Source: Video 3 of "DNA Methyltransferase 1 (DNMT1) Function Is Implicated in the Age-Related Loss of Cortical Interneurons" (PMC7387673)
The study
The authors ask whether the DNA-methylating enzyme DNMT1 plays a part in how inhibitory interneurons of the mouse cortex age. Alongside mouse work, they use cultured cells to test whether DNMT1 affects endosomes and protein degradation pathways.

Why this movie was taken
It is the knockdown condition of a live-imaging comparison with control siRNA. Cultured cerebellar granule (CB) cells received Dnmt1 siRNA (label "DNMT1 siR") and a CD63-GFP overexpression plasmid ("CD63 OE"). CD63-GFP marks endosomal structures, shown here in greyscale in one panel. The authors measured the movement of CD63-GFP positive structures in the neurite-like processes of these cells. Each frame should be a maximum projection of a z-stack through the cell (40x, ApoTome), taken every 5 min from "Start" to "20 min" (5 frames). Scale bar 10 µm. The text does not say which end of the frame is toward the cell body.

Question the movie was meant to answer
Do CD63-GFP positive structures move along the process, and if so in which direction and how fast?

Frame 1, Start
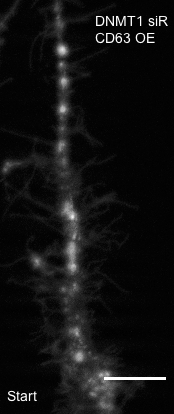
This neurite-like process belongs to a cultured cerebellar granule cell that received Dnmt1 siRNA and overexpresses CD63-GFP. CD63 is a tetraspanin that spans the membrane and concentrates in late endosomes, multivesicular bodies and lysosomes. In axons, kinesins carry such organelles outward along microtubules and dynein carries them back toward the soma, where most degradation occurs; in dendrites microtubule polarity is mixed, so either motor could drive either direction [PMC10035078]. DNMT1 acts in the nucleus, so any effect on this traffic would probably come through changed gene expression. The experiment asks whether endosomes move differently once DNMT1 is depleted.

At the start, the process is already well stocked with CD63 compartments. They sit as separate spots a few micrometres apart in the thin shaft, merge into elongated accumulations midway, and crowd as many small puncta where the process widens. That wide end could be near the soma or an expanded terminal, so I cannot yet call directions anterograde or retrograde. The largest spots, 1–2 µm across, are probably clusters or swellings holding several endosomes. Fine filopodia-like protrusions are faintly outlined, probably because overexpressed CD63 also reaches the plasma membrane, and two side protrusions carry bright accumulations of their own. One frame cannot separate moving from parked endosomes; fast carriers could cross this field within the 5-min interval.

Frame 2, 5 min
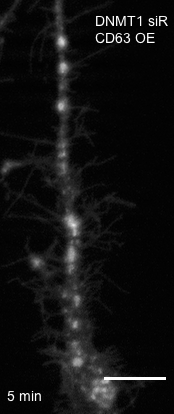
CD63 endosomes shift in both directions along the process, so traffic continues in this Dnmt1 siRNA-treated cell. If the bright spots keep their order and identity, three in the thin shaft move about 0.5–2.3 µm away from the wide end, while the upper midshaft accumulation moves almost 2 µm toward it and spots nearer the wide end shift about 1–2 µm the same way. Nearby side-protrusion accumulations stay almost in place, so field drift cannot explain this.

The largest step is the least certain. The middle bright spot now lies where a fainter punctum sat at Start, and a faint punctum lies behind it. It either moved 2.3 µm and overtook or absorbed the fainter one, or the faint one brightened while the old bright spot dimmed.

These net rates, at most about 0.5 µm/min, are far below the roughly 1.5 µm/s averages of retrograde endosomes in motor-neuron axons [PMC7054680]. The endosomes are probably mostly paused, tethered or switching direction, though 5-min sampling hides round trips.

Grouping changes too: lower in the thin shaft, one dominant spot gives way to a row of three comparable ones while the total CD63 signal there stays almost constant, so endosomes probably spread out locally rather than leaving. Puncta in the wide region now form a rounder, tighter group about 4 µm across. Clustering is more likely than fusion, since separate puncta remain visible.

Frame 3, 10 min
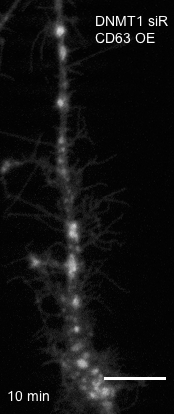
CD63 endosomes keep the directional bias of the previous interval. If the nearest matches are the same organelles, the three in the thin shaft move another 0.6–2.4 µm away from the wide end. The middle one slides past the base of a filopodium that stays put, so cargo probably moves within the shaft rather than the shaft stretching. Net rates remain near 0.1–0.5 µm/min, consistent with long pauses or frequent reversals.

In midshaft, both accumulations and the faint puncta between them shift roughly 1–2 µm toward the wide end. In the lower one, a main body and tail become one spindle, so part of its shift is packing rather than transport.

The tight group in the wide region loosens into distinct puncta, supporting reversible clustering over fusion, perhaps through changing tethers or opposing motor pulls. Filopodia also remodel, so this cell remains active. Whether DNMT1 loss causes any of this needs the control.

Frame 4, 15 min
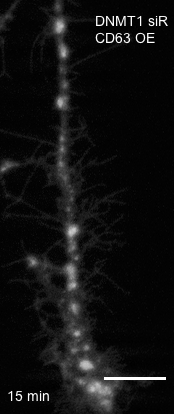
CD63 endosomes slow in the thin shaft while those nearer the wide end continue toward it. If the nearest spots are the same organelles, only the leading thin-shaft endosome still moves, about 0.7 µm farther away from the wide end and drawn out along the shaft; the two behind it have practically stopped. Individual cargo therefore probably changes between moving and pausing, through motor engagement, tethering or opposing pulls.

The upper midshaft accumulation stays put but rounds up, with a dimmer tail. The lower spindle separates into two bodies, one lying closer to the wide end, so its packing at 10 min was at least partly reversible. The next two spots down shift about 1 and 0.7 µm the same way. The nearby side-protrusion accumulation instead moves slightly outward, so whole-process drift does not explain this.

In the wide region, puncta crowd together again into an irregular patch, which supports repeated clustering, although projection can overlay endosomes from different depths.

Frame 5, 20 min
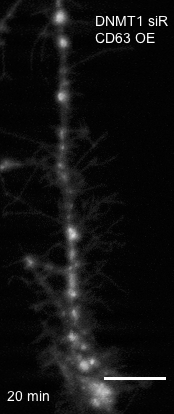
CD63 endosomes in the thin shaft speed up again: if the nearest spots are the same organelles, the three move about 1.5, 1.5 and 0.9 µm farther from the wide end. For the two that had stopped, 15 min was therefore a pause. A faint punctum between them shifts by only about 0.2 µm, and a filopodium rooted there holds its base, so cargo appears to slide individually within the shaft rather than being carried by its elongation.

Midshaft endosomes continue the opposite way. The upper accumulation moves only about 0.5 µm, but the leading body of the lower pair advances about 1.3 µm while its partner spreads into a dim streak, probably a cluster dispersing. Close to the wide end, a large elongated cluster resolves into two spots, while puncta in the wide region pack further into the brightest patch so far. CD63 compartments are probably gathering there, though a change in their depth could contribute.

Over 20 minutes, CD63 endosomes show slow, intermittent, bidirectional movement whose direction depends on region, probably reflecting locally different motor engagement or tethering. Without cell-body orientation or the control, neither anterograde bias nor a DNMT1 effect can be assigned.

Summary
CD63, a tetraspanin, concentrates in late endosomes and lysosomes. In other neurons, kinesins and dynein carry these organelles along microtubules. This Dnmt1 siRNA-treated cell has CD63-GFP endosomes throughout one process at Start, as spots in the thin shaft, elongated midshaft accumulations and crowded puncta at the wide end.

If the bright spots keep their identities, the three thin-shaft endosomes move away from the wide end from Start to 10 min; by 15 min two have stopped and the leading one has slowed, and all three move on by 20 min. The midshaft endosomes mostly move the opposite way, toward the wide end. The lower midshaft accumulation packs into a spindle at 10 min, then separates at 15 min. Puncta in the wide region cluster at 5 min, loosen at 10 min and crowd together again from 15 min, probably by reversible tethering, while the brightest part of that region grows throughout. Filopodia remodel throughout. The cell therefore keeps its endosomes slowly moving and regrouping, with many motors probably paused or opposed.

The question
Partly. CD63-positive structures do move, in both directions. From Start to 20 min, the three thin-shaft endosomes travel about 5, 6 and 2 µm away from the wide end, averaging 0.1–0.3 µm/min; the 6 µm figure is least certain, because the middle spot may have swapped identity with a fainter punctum in the first interval. The upper midshaft accumulation travels about 3.5 µm toward the wide end, nearly 0.2 µm/min. Single intervals reach roughly 0.5 µm/min (Start to 10 min), while 10–15 min shows the thin-shaft slowdown. These are net rates: 5-min sampling hides fast runs, reversals and swapped identities. Because the cell body is not identified, anterograde and retrograde cannot be assigned from this process. The authors' movie legend reports faster retrograde transport after knockdown; this one process cannot show that, and their two control movies have smoother label with few separate spots to match against it.

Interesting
Thin-shaft endosomes slow at 10–15 min and speed up afterwards, as if sharing a driver such as local energy supply. Slow translocation of the whole shaft core is less likely: the leading spot never quite stops, and a faint punctum between the other two stays almost still while they resume. Confidence is low, with only three spots. Imaging every second with labelled microtubules, or photobleached marks on them, would test this.

Endosomes diverge from the lower thin shaft: of the faint puncta there, the upper ones drift away from the wide end and the lower ones toward it from 10 min on. The second knockdown movie shows a similar pattern, with one spot moving about 5 µm away from its wide end and another about 2.5 µm toward it. Microtubule polarity or motor recruitment may change along the shaft. Filopodia bases stay put here, which argues against stretching of the membrane. The divergence is fairly clear, its cause uncertain. EB3 comets would show microtubule polarity, and fixed membrane or substrate marks would show stretch.

A side-protrusion accumulation moves about 1 µm outward, mainly after 10 min, while the whole process stays in place, with faint CD63 patches on its stalk. Late endosomes may supply membrane or be secreted there. This is speculative; CD63-pHluorin would report exocytosis, and a microtubule label would show whether tracks enter.

